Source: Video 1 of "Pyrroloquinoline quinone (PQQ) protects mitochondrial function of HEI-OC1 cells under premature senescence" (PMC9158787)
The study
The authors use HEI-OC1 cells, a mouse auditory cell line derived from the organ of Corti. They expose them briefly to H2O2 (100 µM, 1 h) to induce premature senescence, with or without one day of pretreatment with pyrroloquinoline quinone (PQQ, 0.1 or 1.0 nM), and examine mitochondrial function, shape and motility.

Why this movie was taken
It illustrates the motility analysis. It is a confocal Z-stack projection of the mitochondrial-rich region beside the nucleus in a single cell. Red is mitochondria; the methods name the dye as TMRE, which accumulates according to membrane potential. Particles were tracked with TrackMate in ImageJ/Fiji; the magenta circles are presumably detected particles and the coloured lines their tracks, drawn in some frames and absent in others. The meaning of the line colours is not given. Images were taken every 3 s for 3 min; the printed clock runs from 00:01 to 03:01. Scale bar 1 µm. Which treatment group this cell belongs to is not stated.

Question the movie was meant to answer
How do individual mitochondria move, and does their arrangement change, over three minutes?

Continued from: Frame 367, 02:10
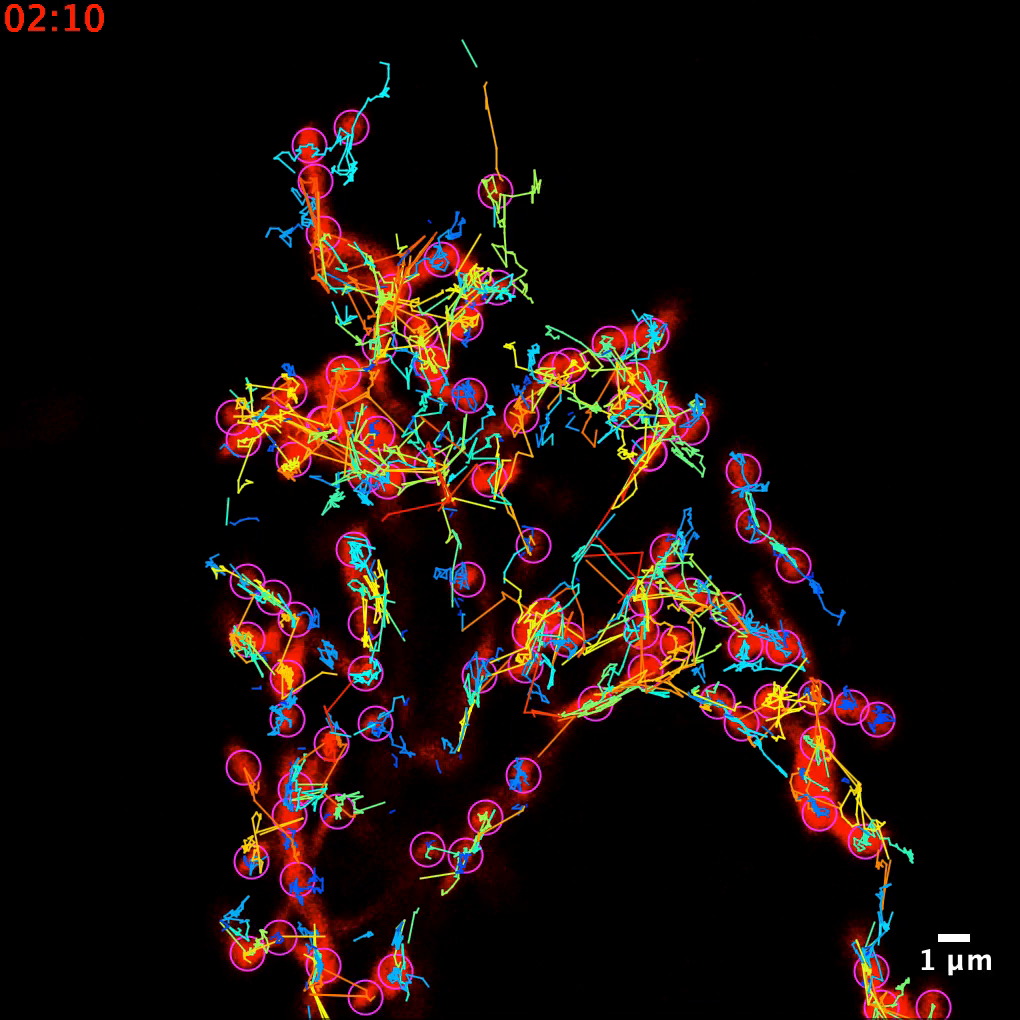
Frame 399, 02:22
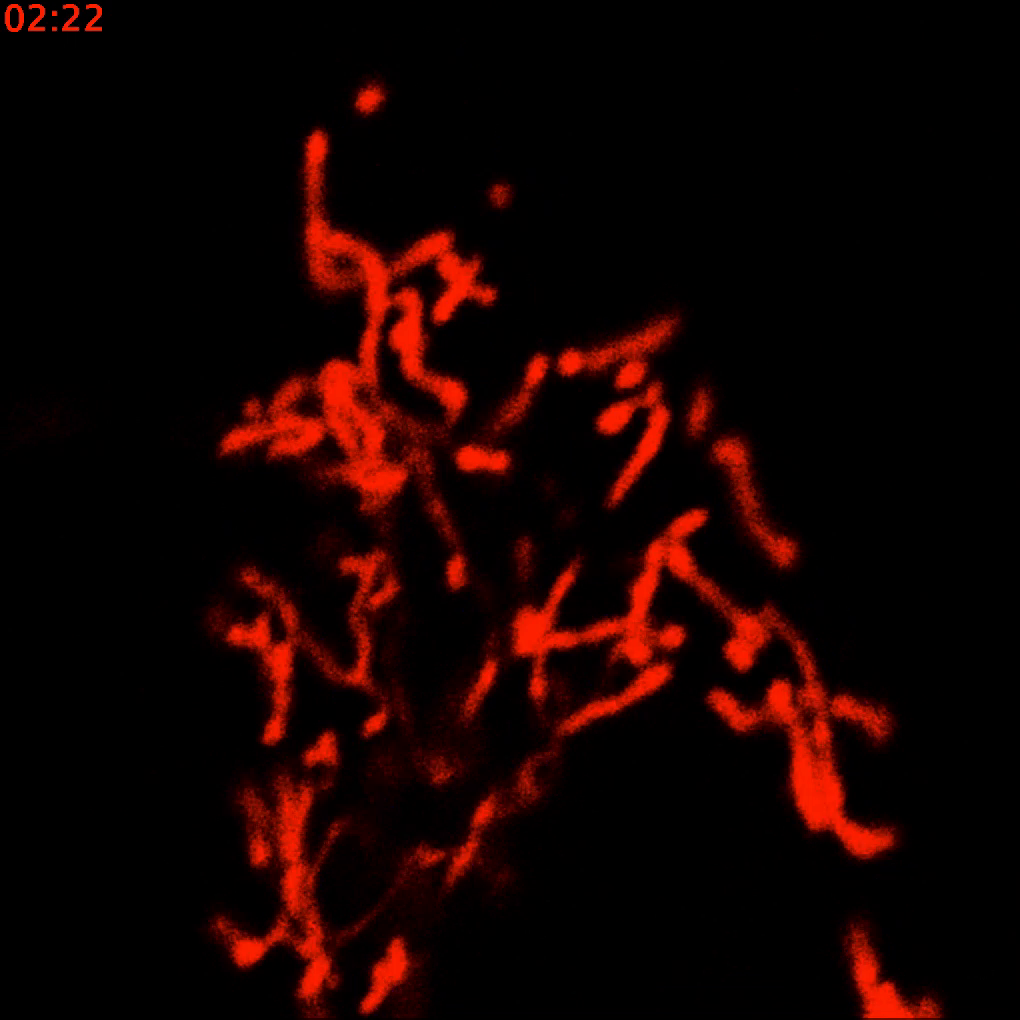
The isolated mitochondrion makes its longest outward advance while most of the network stays anchored. It steps about 0.5 µm by 02:13 and 0.3 µm in each of the next two intervals, then holds after 02:19. Together with its slow start since 02:04, this is one sustained course of nearly 2 µm, followed by a pause. Intermittent motor pulling would suit it, though release from a tether remains possible. The arm's outer rod keeps creeping along its axis, both ends shifting by roughly half a micrometre or more. The dim body beyond the cluster slips back about 0.7 µm by 02:19, then recovers, so it is only jostling.

A bead changes partners: it parts from the upper end of the straightened rod by 02:16 and looks continuous with a neighbouring tubule by 02:22. Contact, fission and fusion in sequence would explain this, but content exchange is untested. The short crosswise rod keeps its gap from its former partner. Nearby, a curved mitochondrion's inner end reaches roughly 1 µm further toward the arm after 02:16, by pulling or tilting into focus. TMRE dims only gradually, with no sudden general loss.

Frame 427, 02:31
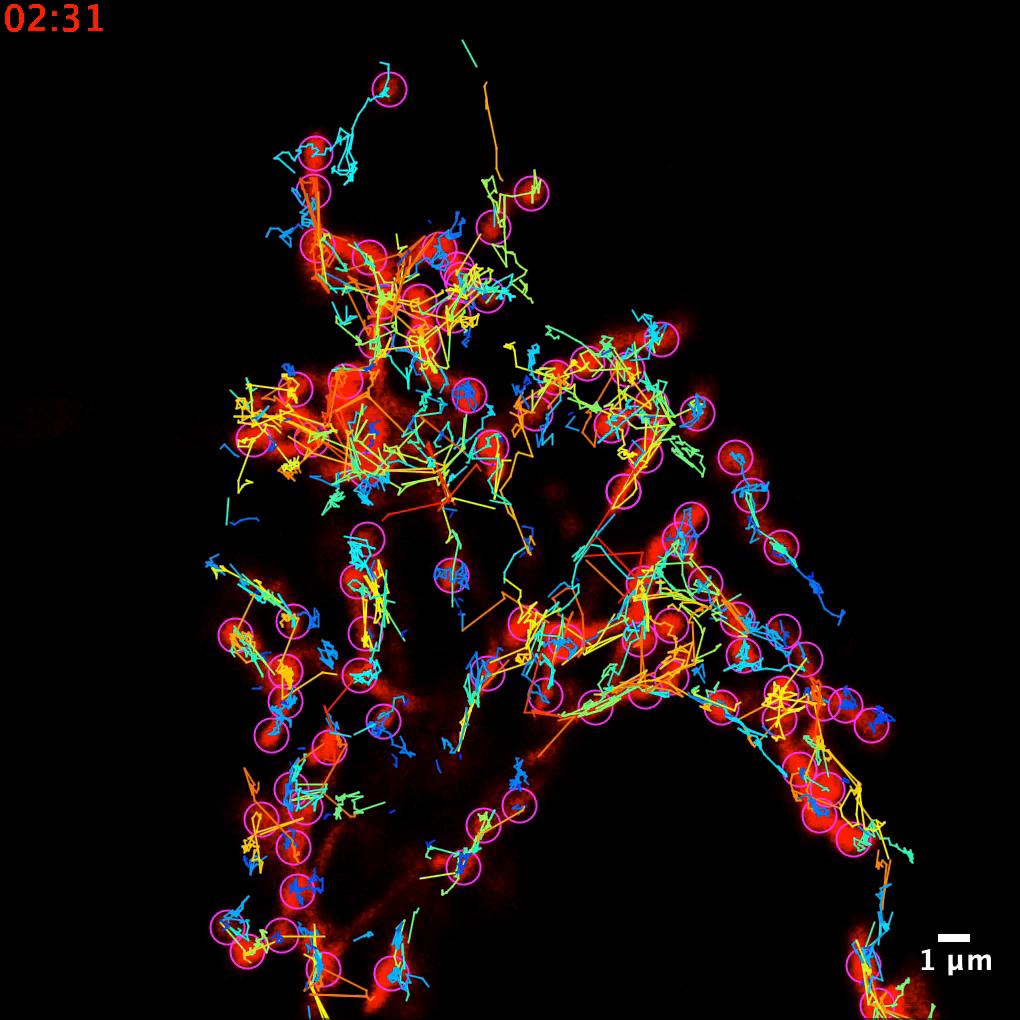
The forked tubule sends out a thin, dim tail toward the body beyond the cluster: a bud at 02:22 lengthens by 02:28, and by 02:31 its base has parted with a dark gap of about half a micrometre. Its far end then lies against the dim body. Elsewhere, pulling force draws such tails from mitochondria and they can then disconnect by fission (PMC10998583); here the force is not seen, and a separate rod sliding out from beneath the fork could look similar. The dim body holds until 02:25, then moves about 1 µm sideways by 02:31, mostly in the last step.

The isolated mitochondrion creeps on by about 0.2 to 0.3 µm in each three-second step, partly sideways. At 0.07 µm/s this is slow enough for drift on a loosened tether as well as weak motor pulling.

The short crosswise rod pivots upright, consistent with its being free of its former partner. On the arm's inner side, a thin upright limb is still present at 02:28 and gone by 02:31, perhaps retracted or tilted. The arm's outer rod has stopped creeping.

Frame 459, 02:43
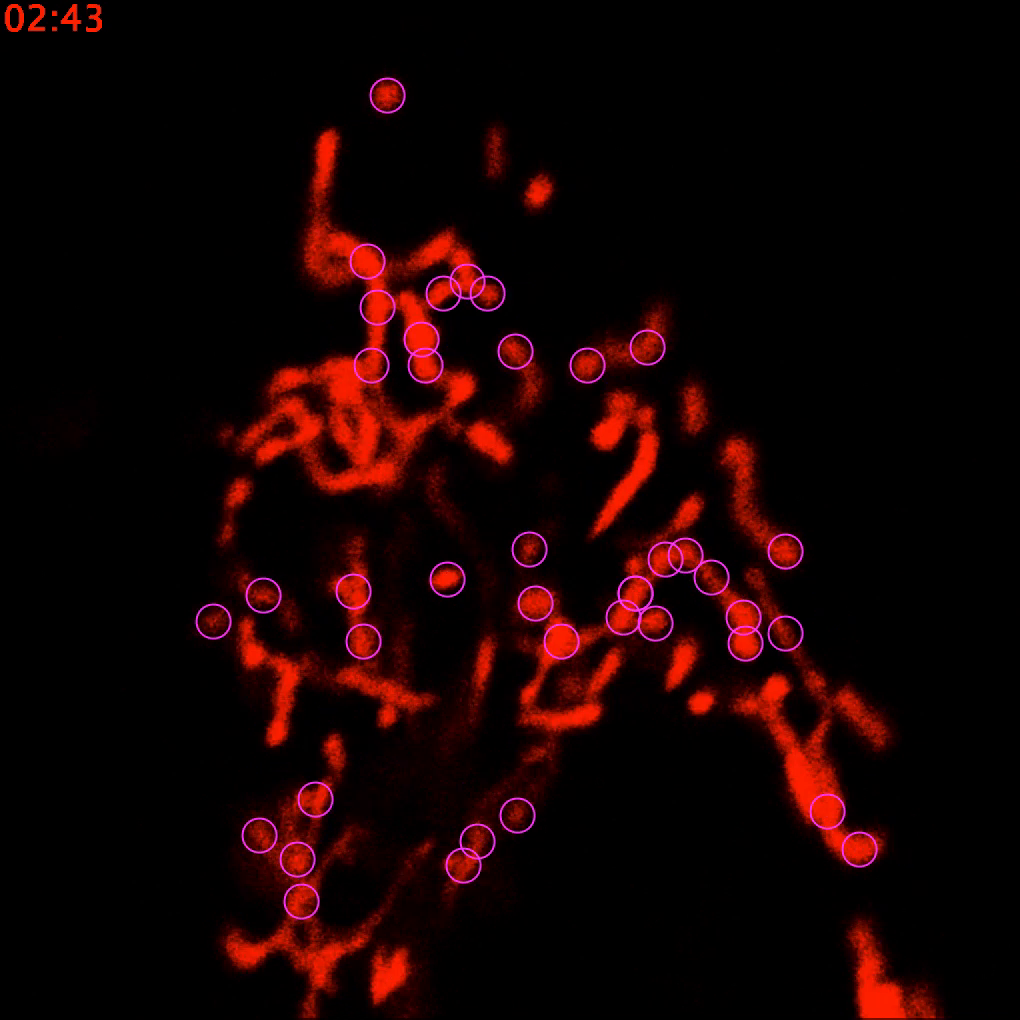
The tail that parted from the forked tubule now travels as a free rod, making this movie's strongest case so far for motor-driven transport. About 2 µm long and aligned with its path, it moves nearly 1 µm outward by 02:34, then about 0.3, 0.4 and 0.5 µm in the next three steps. The course is steady and straight, much as the dim body's was earlier, which would fit a shared microtubule. A dark gap behind it rules out a visible tether, though a hidden thread remains possible. The dim body beside it only jostles.

The isolated mitochondrion stops its outward course and jostles within about 0.3 µm, while the arm's outer rod stays put.

On the cluster's far side, another thin limb is drawn out by well over 1 µm by 02:37 and lengthens further by 02:40. By 02:43 a narrow dark gap separates it from the cluster as a short, beaded rod. Extension followed by separation again suggests pulling and then fission, though the neck may only have left focus. A faint mitochondrion between cluster and arm is detected again from 02:40, so its signal hovers near the detection limit.

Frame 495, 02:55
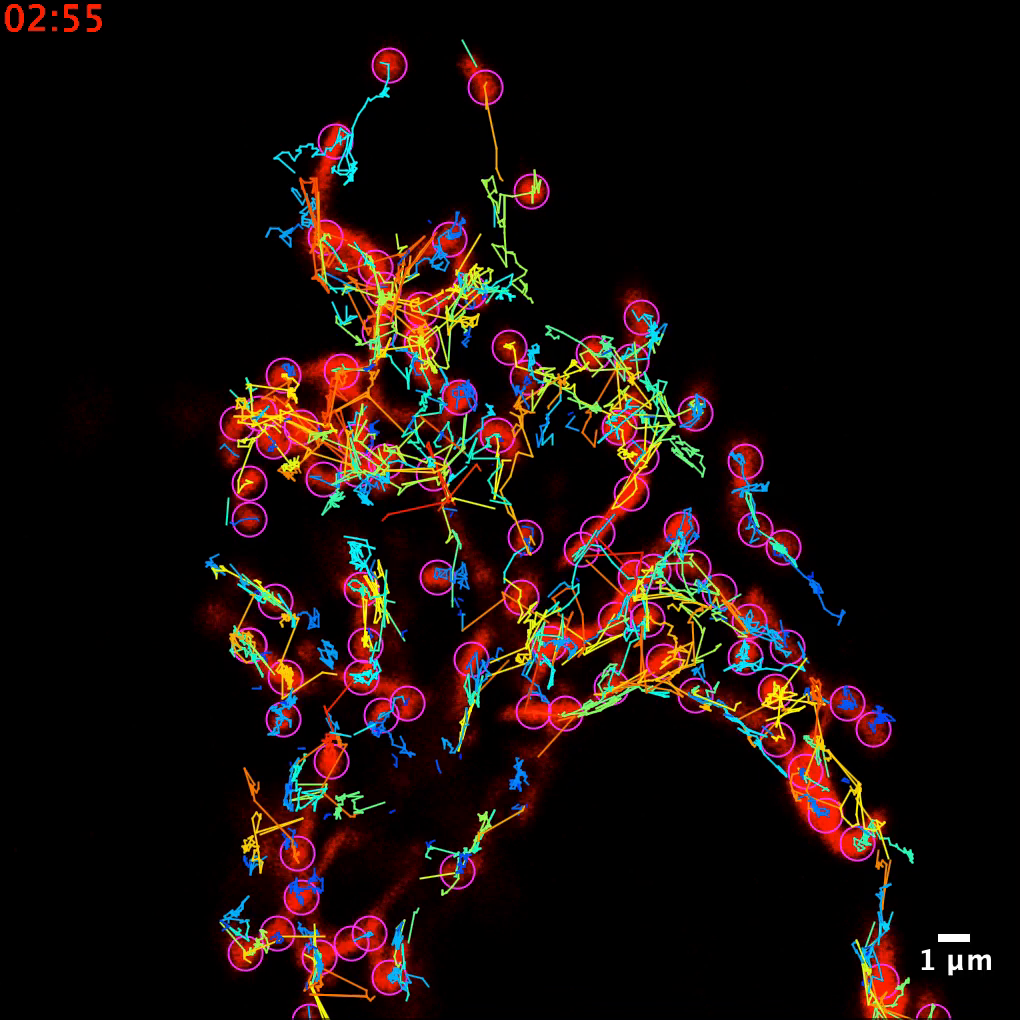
The free rod from the outer cluster makes its fastest move, strengthening the case for motor transport. It travels about 1.8 µm outward in the three seconds to 02:46 (roughly 0.6 µm/s), seems to slip back slightly by 02:49, then gains another 0.6 µm or so by 02:55. Mitochondria in zebrafish axons run at a similar speed (PMC6579510). The dim body it has passed darts about 0.7 µm outward in the same interval and falls back by 02:49. The isolated mitochondrion hardly moves then, so the run is not whole-cell drift, but a brief local push could have shifted both neighbours.

The isolated mitochondrion waits until 02:46, steps about 0.5 µm outward, then slows, another episode of intermittent pulling or loosened tethering. The beaded rod on the cluster's far side stays apart, with a narrow gap until 02:52.

Nearer the arm, the curved mitochondrion's inner end reaches roughly 1.5 µm further toward the arm by 02:49 and then largely holds. Its other end now meets the clump it lay beside, so the whole organelle may have slid along its axis; tilt, overlap or fusion remain possible. Most neighbours remain tethered.

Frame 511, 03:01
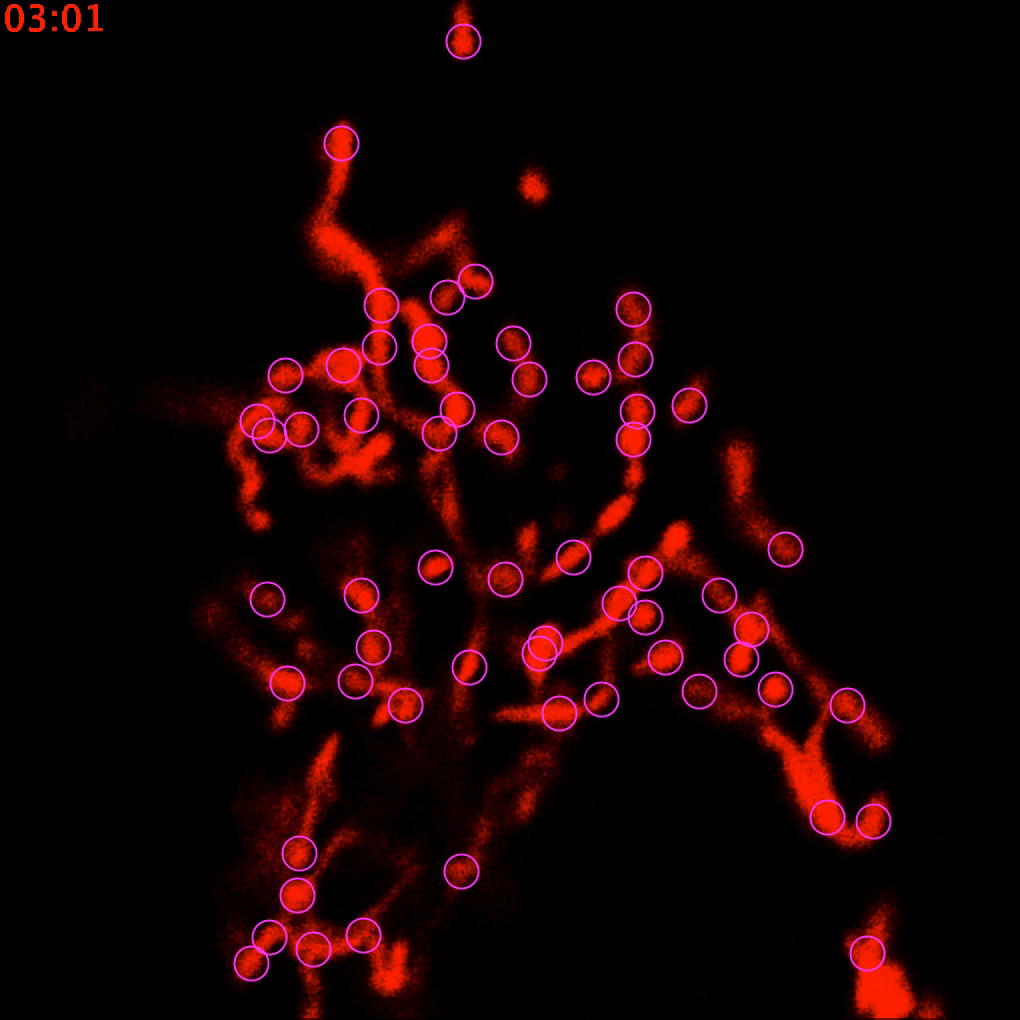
Over these three minutes most mitochondria have stayed tethered and flexed in place, while a few bodies at the margin made intermittent runs. The free rod from the outer cluster pauses until 02:58, shifting about 0.2 µm, then runs at least 1.3 µm by 03:01, when its leading end crosses the field's edge. Repeated outward runs and pauses probably reflect a motor working on a microtubule. The dim body behind it holds still.

The isolated mitochondrion is present at 02:58 but gone at 03:01. Leaving the field would have needed a jump of about 2 µm, so it more probably left focus, though loss of TMRE is possible.

The beaded rod on the cluster's far side is continuous with the cluster again by 02:58, as one wavy tubule. It may have refused, or its neck may have come back into focus. The outermost limb is clearly continuous with the network, and the curved mitochondrion now belongs to a beaded chain reaching toward the arm. TMRE has dimmed gradually across the field, as bleaching alone could cause, without a sudden general collapse. One cell of unknown treatment cannot show what stress or PQQ does.

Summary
In this HEI-OC1 cell, polarised mitochondria crowd beside the probable nucleus; membrane potential draws TMRE into their matrix. Elsewhere, tethers hold mitochondria while kinesin and dynein pull them along microtubules, and fusion and fission remodel them. Throughout this movie most stay put while their ends flex and swing, as tethering would predict. Contacts often prove brief: a hairpin curls into a ring at 00:37, opens by 00:40, re-curls by 01:07, and later straightens and seems to lose its tip. One S-shaped mitochondrion, apparently continuous from 00:25 to 01:04, collapses into a branched hub by 01:07. Pieces also separate: ends of two arm tubules at 00:34, a thin arm thread by 01:01, and a bright piece that leaves one tubule by 01:37 and joins another mitochondrion by 01:58. The arm's outer rod creeps nearly 3 µm along its axis. A small round mitochondrion runs outward from the outer cluster at 01:16–01:22 and 01:37–01:43, and a rod follows from 02:31 at up to 0.6 µm/s, reaching the field's edge by 03:01. These runs suggest motor transport. TMRE dims gradually everywhere, which bleaching could explain.

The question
The movie answers it partly. Most mitochondria jostle within about a micrometre; a few at the margin make intermittent runs with pauses or reversals (00:22–00:28, 01:16–01:22, 02:04–02:19, 02:31–03:01). The arrangement changes locally: the arm gains a gap by 01:07, limbs extend, small pieces change partners, and a curved mitochondrion from the clump becomes part of a beaded chain reaching toward the arm by 03:01. The overall cluster-and-arm layout persists. Several separations leave fully dark gaps, which makes fission likely; fusion remains unproven because projection can mimic it. Several detections can lie on one tubule, and some long links look false, so the tracks do not cleanly measure individual mitochondria. The treatment is unknown, so effects of stress or PQQ cannot be judged.

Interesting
1. Two bodies leave the outer cluster on similar courses. The first had touched the forked tubule repeatedly; the second grew from that tubule as a thin tail at 02:22–02:28 and had detached by 02:31. Tensile force produces such tail-like fission in other cells (PMC10998583). I am fairly confident of the runs and the detachment, less of a shared microtubule. Imaging labelled microtubules with mitochondria, then depolymerising them with nocodazole, would test this.

2. Mitochondrial pieces are handed on. The bright piece crosses from the arm to a new partner, and a bead leaves the clump by 01:22, joins the hairpin by 01:37 and belongs to another tubule by 02:22. Sequential fission and fusion is known (PMC3359327), but contact could look the same. My confidence in the exchanges is moderate to high, in fusion moderate. Photoactivating a matrix protein in the piece would show whether contents mix; labelling Drp1 would show whether it gathers at the necks.

3. The arm's gap opens when a beaded thread narrows, breaks by 01:01 and recoils about 2 µm; a narrower gap of nearly 2 µm remains at 03:01. Tension probably drove the recoil, but what cut the thread is unknown. A potential-independent matrix marker in full 3D stacks would exclude depolarisation or tilt.

